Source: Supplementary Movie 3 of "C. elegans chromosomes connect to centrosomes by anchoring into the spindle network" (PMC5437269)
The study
The authors combine electron tomography of whole spindles, live light microscopy and mathematical modelling to study how microtubules are arranged between centrosomes and chromosomes, and where they come from.

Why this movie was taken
Microtubule polarity could not be clearly read from the tomograms, so growth was filmed live. An early embryo expressing EBP-2::GFP (no other treatment stated) is shown in greyscale, from metaphase. EBP-2 binds growing microtubule plus-ends, so moving spots (comets) report growing ends. The authors analysed regions in the spindle, at the chromosomes, and in inner and outer zones around the centrosome; none is labelled here. Single-plane spinning disc confocal, 60x. The caption gives 5 frames per second and 150 ms exposure; the Methods give one frame every 250 ms and 200 ms exposure, so exact timing is unsure. The caption mentions two examples, but the first and last frames appear to show one embryo. No clock or scale bar.

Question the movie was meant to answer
In which direction and how fast do microtubule plus-ends grow in different regions in and around the spindle?

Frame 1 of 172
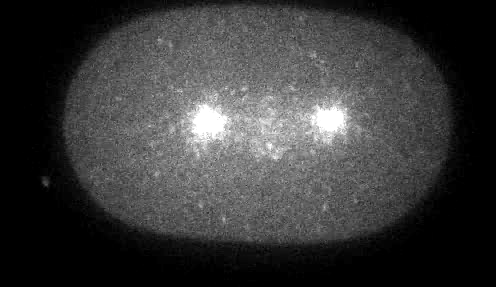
This is a one-cell C. elegans embryo whose mitotic spindle lies along the cell's long axis, apparently in metaphase. Each centrosome nucleates microtubules, some reaching toward the chromosomes and others radiating as astral microtubules toward the cortex. In this embryo type, cortical dynein pulls on the asters to position the spindle, while microtubules ending near the chromosomes link them, directly or through other microtubules, to the poles.

EBP-2::GFP binds only transiently at growing plus-ends, so it reports where polymer is being added rather than total microtubule mass. The two centrosomes dominate because many young microtubules start growing there, and probably also because the crowded ends cannot be resolved; they saturate the image. Fainter signal fills the spindle between them, with brighter patches near its middle, where the chromosomes should be, suggesting that ends also grow close to chromatin. Scattered spots in the cytoplasm are probably astral plus-ends, above a haze of unbound EBP-2. The poles are still only about a third of the cell length apart, consistent with anaphase elongation not having begun.

A single frame cannot give direction. Tracking comets will test whether plus-ends grow mainly outward from centrosomes, or whether some grow poleward from near the chromosomes, and whether speed differs by region.

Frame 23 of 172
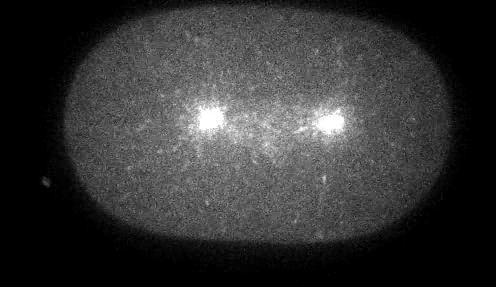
Both asters and both half-spindles are adding polymer at plus-ends that grow away from the centrosomes. Astral EBP-2 comets leave each pole in several directions: two can be followed toward the nearer cortex on one flank of the right-hand pole, and one leaves the left-hand pole on the opposite flank. This fits minus-ends lying near the centrosomes and plus-ends exploring toward the cortex, where dynein can capture them. Taking the embryo as about 50 µm long and 5 frames per second, they advance very roughly 0.7–1.2 µm/s. A later comet follows almost the same path beside the right-hand pole, perhaps along a small bundle or a shared route.

Inside the spindle, comets are fainter but some can be followed once the spindle's own motion is discounted. They run from the poles toward the chromosomes; one in the left half covers about 2 µm between frames 1 and 17, at roughly 0.7 µm/s. No clear poleward track appears.

The spindle is already turning: by frame 17 the right-hand pole shifts about 0.5 µm toward the flank bearing the mid-spindle EBP-2 patches and the left-hand pole as far the other way, a tilt change of 3–4° that is starting to reverse by frame 23. Pole spacing does not increase, so the spindle still looks metaphase-like. The centrosomes' smaller saturated area probably reflects bleaching rather than less nucleation.

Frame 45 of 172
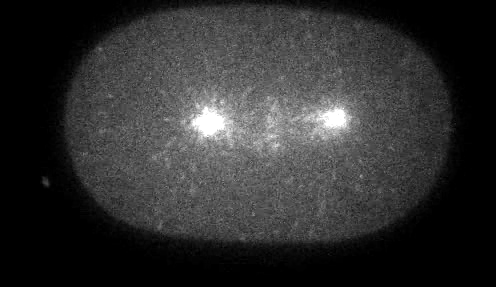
The asters keep sending growing plus-ends outward while the spindle swings back through its first small tilt. One EBP-2 comet runs obliquely from the right-hand pole toward the cortex, and another approaches the cortex on the left-hand pole's side, at very roughly 1 µm/s under the same scale and timing assumptions. Spots also line up between the right-hand pole and the opposite flank, so routes used repeatedly, perhaps along bundles, are not confined to one side.

The poles move sideways in opposite directions, reversing the tilt by about 3–4°, and from about frame 27 they move slightly apart. Unequal cortical dynein pulling on the asters could do this, and a second swing makes rocking likelier than drift. The separation, only 4–5% overall, may herald anaphase but does not establish it.

EBP-2 now forms a clearer transverse band mid-spindle, suggesting that growing ends gather near the chromosomes. They arrive from both poles: comets from the right-hand pole, for example between frames 21 and 44, and from the left-hand pole after frame 34 run toward the band at roughly 0.6–0.8 µm/s. Without a chromatin marker, plate and separating chromatids cannot be told apart.

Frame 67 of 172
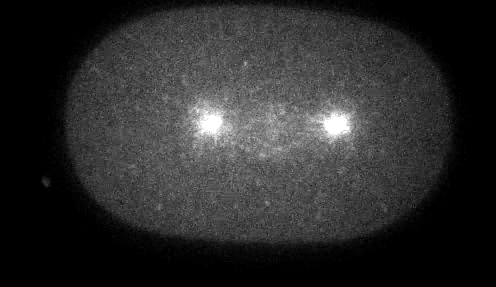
The asters are now swinging one pole rather than lengthening the spindle. The right-hand pole drifts slightly further sideways until about frame 56, then reverses and moves roughly 1 µm toward the opposite flank by frame 67, cancelling the tilt; the left-hand pole barely moves. In other studies of this embryo, cortical pulling drives transverse oscillations, mainly during anaphase, and the pulling complex is enriched posteriorly (PMC13277819). This reversal continues the rocking of the earlier frames, and the spindle's offset to the right hints that this end is posterior. Pole spacing stays constant, so the earlier slight separation has not continued.

EBP-2 spots mark growing ends moving outward from each aster, at about 1 µm/s under the same assumptions.

Inside the spindle, comets again run from the poles toward the chromosomes. Two from the right-hand pole, around frames 46–60 and 61–73, move at roughly 0.8–1.1 µm/s. Changing patches persist along one spindle flank level with the chromosomes, where ends growing in from the poles probably finish at the plate's edge. No poleward track stands out.

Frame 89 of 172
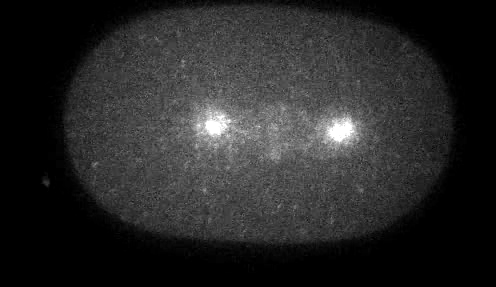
Cortical pulling on the asters is probably still rocking the spindle, and now appears to carry it along the cell axis. The right-hand pole swings about 1 µm toward the flank with the mid-spindle EBP-2 patches by about frame 77, pauses until about frame 82, then starts back. From about frame 80 both poles move 0.5–0.7 µm toward the presumed posterior. Their spacing is almost unchanged, so this is displacement of the whole spindle, as net posterior dynein pull would produce, and not anaphase elongation.

The left-hand aster still extends plus-ends outward: one comet can be followed toward the nearby cortex up to frame 89, at roughly 0.7–1 µm/s under the same assumptions.

The right half of the spindle gives some of the clearest internal growth so far. Two EBP-2 comets leave the right-hand pole around frames 70–73 and run about 2–3 µm toward the chromosomes by frames 86–88, at roughly 0.7 and 1.1 µm/s. A bright spot near the chromosomes at frame 82 stays almost in place, as a cluster of ends at the plate would. By frame 89 EBP-2 still marks a transverse band mid-spindle, so ends growing in from the poles probably gather there; no poleward track is evident.

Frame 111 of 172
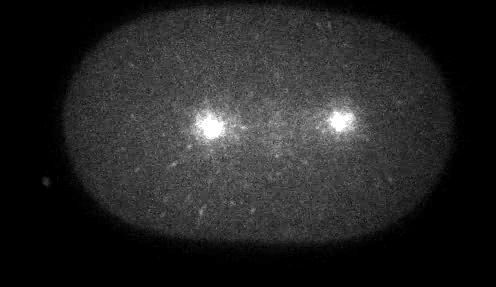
Forces on the asters are still rocking the spindle, and the tilt has now reversed. Mostly by frame 104, the right-hand pole swings about 1 µm away from the flank bearing the mid-spindle EBP-2 patches. Meanwhile the left-hand pole moves a little over 0.5 µm the other way, then partly returns by frame 111. This opposed, alternating motion fits cortical dynein dominating on alternate sides. Pole spacing rises about 3%, too little to establish anaphase elongation.

The clearest astral growth so far comes from the right-hand aster, where two EBP-2 comets run in file toward the flank cortex from frame 96. They advance at roughly 1.2 µm/s through the cell, but their pole is moving the same way, so their microtubules lengthen at nearer 0.9–1 µm/s under the same assumptions. Their shared route supports closely spaced or bundled microtubules. Successive plus-ends from the left-hand aster probably share a route toward the opposite flank.

Inside the spindle, EBP-2 comets run from both poles toward the chromosomes at roughly 0.7–1 µm/s, including one from the right-hand pole from frame 97. At frame 111 the spot between the left-hand pole and the chromosomes is one of these, growing away from its pole. The mid-spindle band dims only as much as the cytoplasm, which points to bleaching rather than fewer growing ends.

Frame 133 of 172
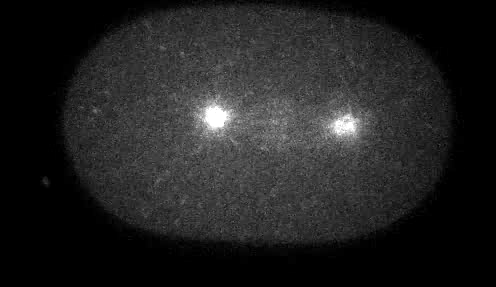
Forces on the asters have reversed the spindle's tilt again, rotating it by about 6°. The left-hand pole swings just over 1 µm away from the flank with the recurring mid-spindle EBP-2 patches; the right-hand pole starts later, after frame 122, and moves about half as far the other way. Alternating dynein pull remains likely, but the presumed anterior pole moves more here, contrary to the expected posterior bias. Both poles also drift posteriorly, and their spacing holds the slight gain of the last interval without adding to it.

The left-hand aster gives the clearest axial track: one EBP-2 comet runs from frame 118 to 133 toward the anterior cortex at a little over 1 µm/s under the same assumptions. Two ends from the right-hand aster probably grow toward opposite flanks.

The spot near the left-hand pole continues toward the chromosomes until about frame 120, at roughly 0.8–1 µm/s. A comet from the right-hand pole covers about 3 µm toward them between frames 116 and 135, at about 0.8 µm/s. Growth inside the spindle therefore still converges on the chromosomes, although EBP-2 there looks diffuse. The right-hand centrosome's dimmer, mottled signal may reflect focus rather than weaker nucleation.

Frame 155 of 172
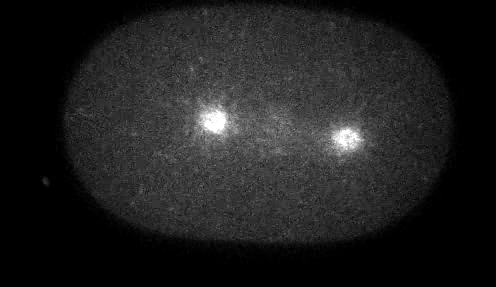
Forces on the asters carry the right-hand pole further toward the flank with the recurring EBP-2 patches, so the existing tilt deepens by about 4° instead of reversing. The pole travels about 1.7 µm, mostly by frame 148, then almost stalls; the left-hand pole follows by about 0.5 µm after frame 144. The larger posterior swing fits the stronger posterior dynein pull known in this embryo, so the last interval's anterior bias was not sustained. Pole spacing grows 2–3%, mainly after frame 144 as the left-hand pole shifts anteriorly. This is a third small step, and neither earlier gain has been lost, so slow elongation is now likely, though it does not by itself prove anaphase.

The anterior comet probably continues outward until frame 144, at roughly 0.6–0.8 µm/s under the same assumptions, slower than before as it nears the cortex; later streaks closer to the cortex may be the same end or a follower.

Mid-spindle, EBP-2 stands out again as a band from about frame 134, with spots at both edges around frame 140, and looks slightly broader along the spindle axis than before. It remains one band, so no separating chromatids can be made out. EBP-2 comets from the left-hand pole still run toward it, for example at frames 134–143, at roughly 0.8 µm/s.

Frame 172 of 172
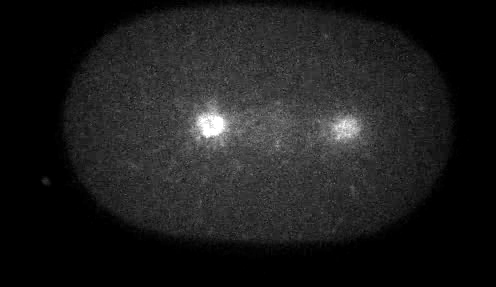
Forces on the asters now swing the spindle back, removing most of the tilt: it rotates by about 6° and ends nearly parallel to the cell axis. The right-hand pole, stalled until about frame 163, moves roughly 1.3 µm away from the flank with the recurring EBP-2 patches, while the left-hand pole drifts about 0.5 µm the other way throughout. This again fits alternating dynein pull, stronger posteriorly. Spacing rises only about 1%, keeping the earlier gains.

The right-hand centrosome shows a dim core within an EBP-2 ring, clearest around frames 158–166, and the left-hand one shows a weaker version by about frame 166, probably because growing ends surround the centriole region. Falling signal has unmasked a core that saturation hid before. The right-hand centrosome's later blur could be defocus.

A radially elongated streak beside the right-hand aster stays nearly in place in the cell from frame 166 to 172, yet its pole is retreating from it. The distance between them grows at about 1 µm/s, so this is probably an ordinary growing end rather than a paused one.

Inside the spindle, comets from both poles still run toward the chromosomes at roughly 0.7–0.9 µm/s, including one along the patch-bearing flank from frame 156 to 172. The mid-spindle EBP-2 band remains single. These frames therefore add to the evidence for growth from pole to chromosomes and from pole to cortex; a poleward track is still missing.

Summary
In this one-cell embryo, both centrosomes continually launch microtubules whose EBP-2-marked plus-ends grow outward, toward the cortex in the asters and toward the chromosomes inside the spindle, while forces on the asters move the spindle. The movie lasts roughly 34–43 s, depending on frame interval. Astral growth is clearest at frames 78–89 (15–22 s), 96–111 (19–28 s) and 118–133 (23–33 s); internal growth is clearest at frames 21–44, 70–88 and 97–135.

The spindle rocks from the start, with tilt extremes near frames 17, 56, 80, 106 and 148, and the swings grow from about 3–4° to 11°. The right-hand, presumed posterior, pole usually swings more. Cortical dynein known from other work probably drives this. That pole ends about 2 µm further posterior, the left-hand pole about 0.5 µm. The poles separate by roughly 11% in three steps, near frames 27–45, 82–105 and 135–163, none of them reversed; about a third comes after frame 133. This may be very early anaphase, but the mid-spindle EBP-2 signal stays a single band, and chromatid separation cannot be seen. That band holds at about 1.7–1.8 times the cytoplasmic level while overall signal halves, probably by bleaching.

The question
Largely answered for direction. Astral plus-ends grow away from the centrosomes toward the cortex (214 of 223 directed tracks), with a median near 0.8 µm/s (mostly 0.7–1.0). Inside the spindle, 64 of 65 directed tracks run from a pole toward the chromosomes, in every part of the movie, with a median near 0.7 µm/s (mostly 0.5–0.8). Most tracks end at or before the mid-spindle band.

Growth toward the poles is therefore rare among ends that can be followed. A poleward comet of similar brightness would have had roughly even odds of being followed, so many can be excluded; short, faint or brief ones near the chromosomes cannot.

Speeds assume a 50 µm embryo and 5 frames per second; a 250 ms interval would lower them by a fifth. At the same distance from a centrosome, spindle and astral ends grow at similar speeds. Speed seems to rise from about 0.6 µm/s within 3.5 µm of a centrosome to about 0.85 µm/s beyond 8 µm, but few tracks lie close in, and growth out of the focal plane would look slow. Within about 2 µm of each centre, crowded signal hides individual comets, so the innermost zone is not measured.

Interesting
First, the rocking grows while the spindle lengthens slowly. Like tilts recur every 50–70 frames, or 10–17 s. Other studies place these oscillations mainly in anaphase (PMC13277819), yet here they begin before lengthening and with no sign of chromatid separation. Cortical pulling may build before, or just as, chromatids separate. The motion is clear, but its cause and stage are not. A histone marker would time anaphase; depleting GPR-1/2 should reduce rocking if dynein pulls.

Second, successive comets follow shared routes from an aster, most clearly at frames 96–111. This could mean bundled microtubules, or new growth along existing ones. I am moderately confident of the shared path, but not of its basis. Faster volumetric imaging with labelled tubulin, or tomography of asters, could separate these.

Third, mid-spindle EBP-2 is stronger on one flank at first, by about a quarter at the plate's edges, but the two sides become equal after about frame 134, during the largest tilt. Growing ends may have concentrated at one edge of the plate, or the spindle may have rolled or shifted in the focal plane. Confidence in the cause is low. Z-stacks with labelled chromosomes in several embryos would test it.

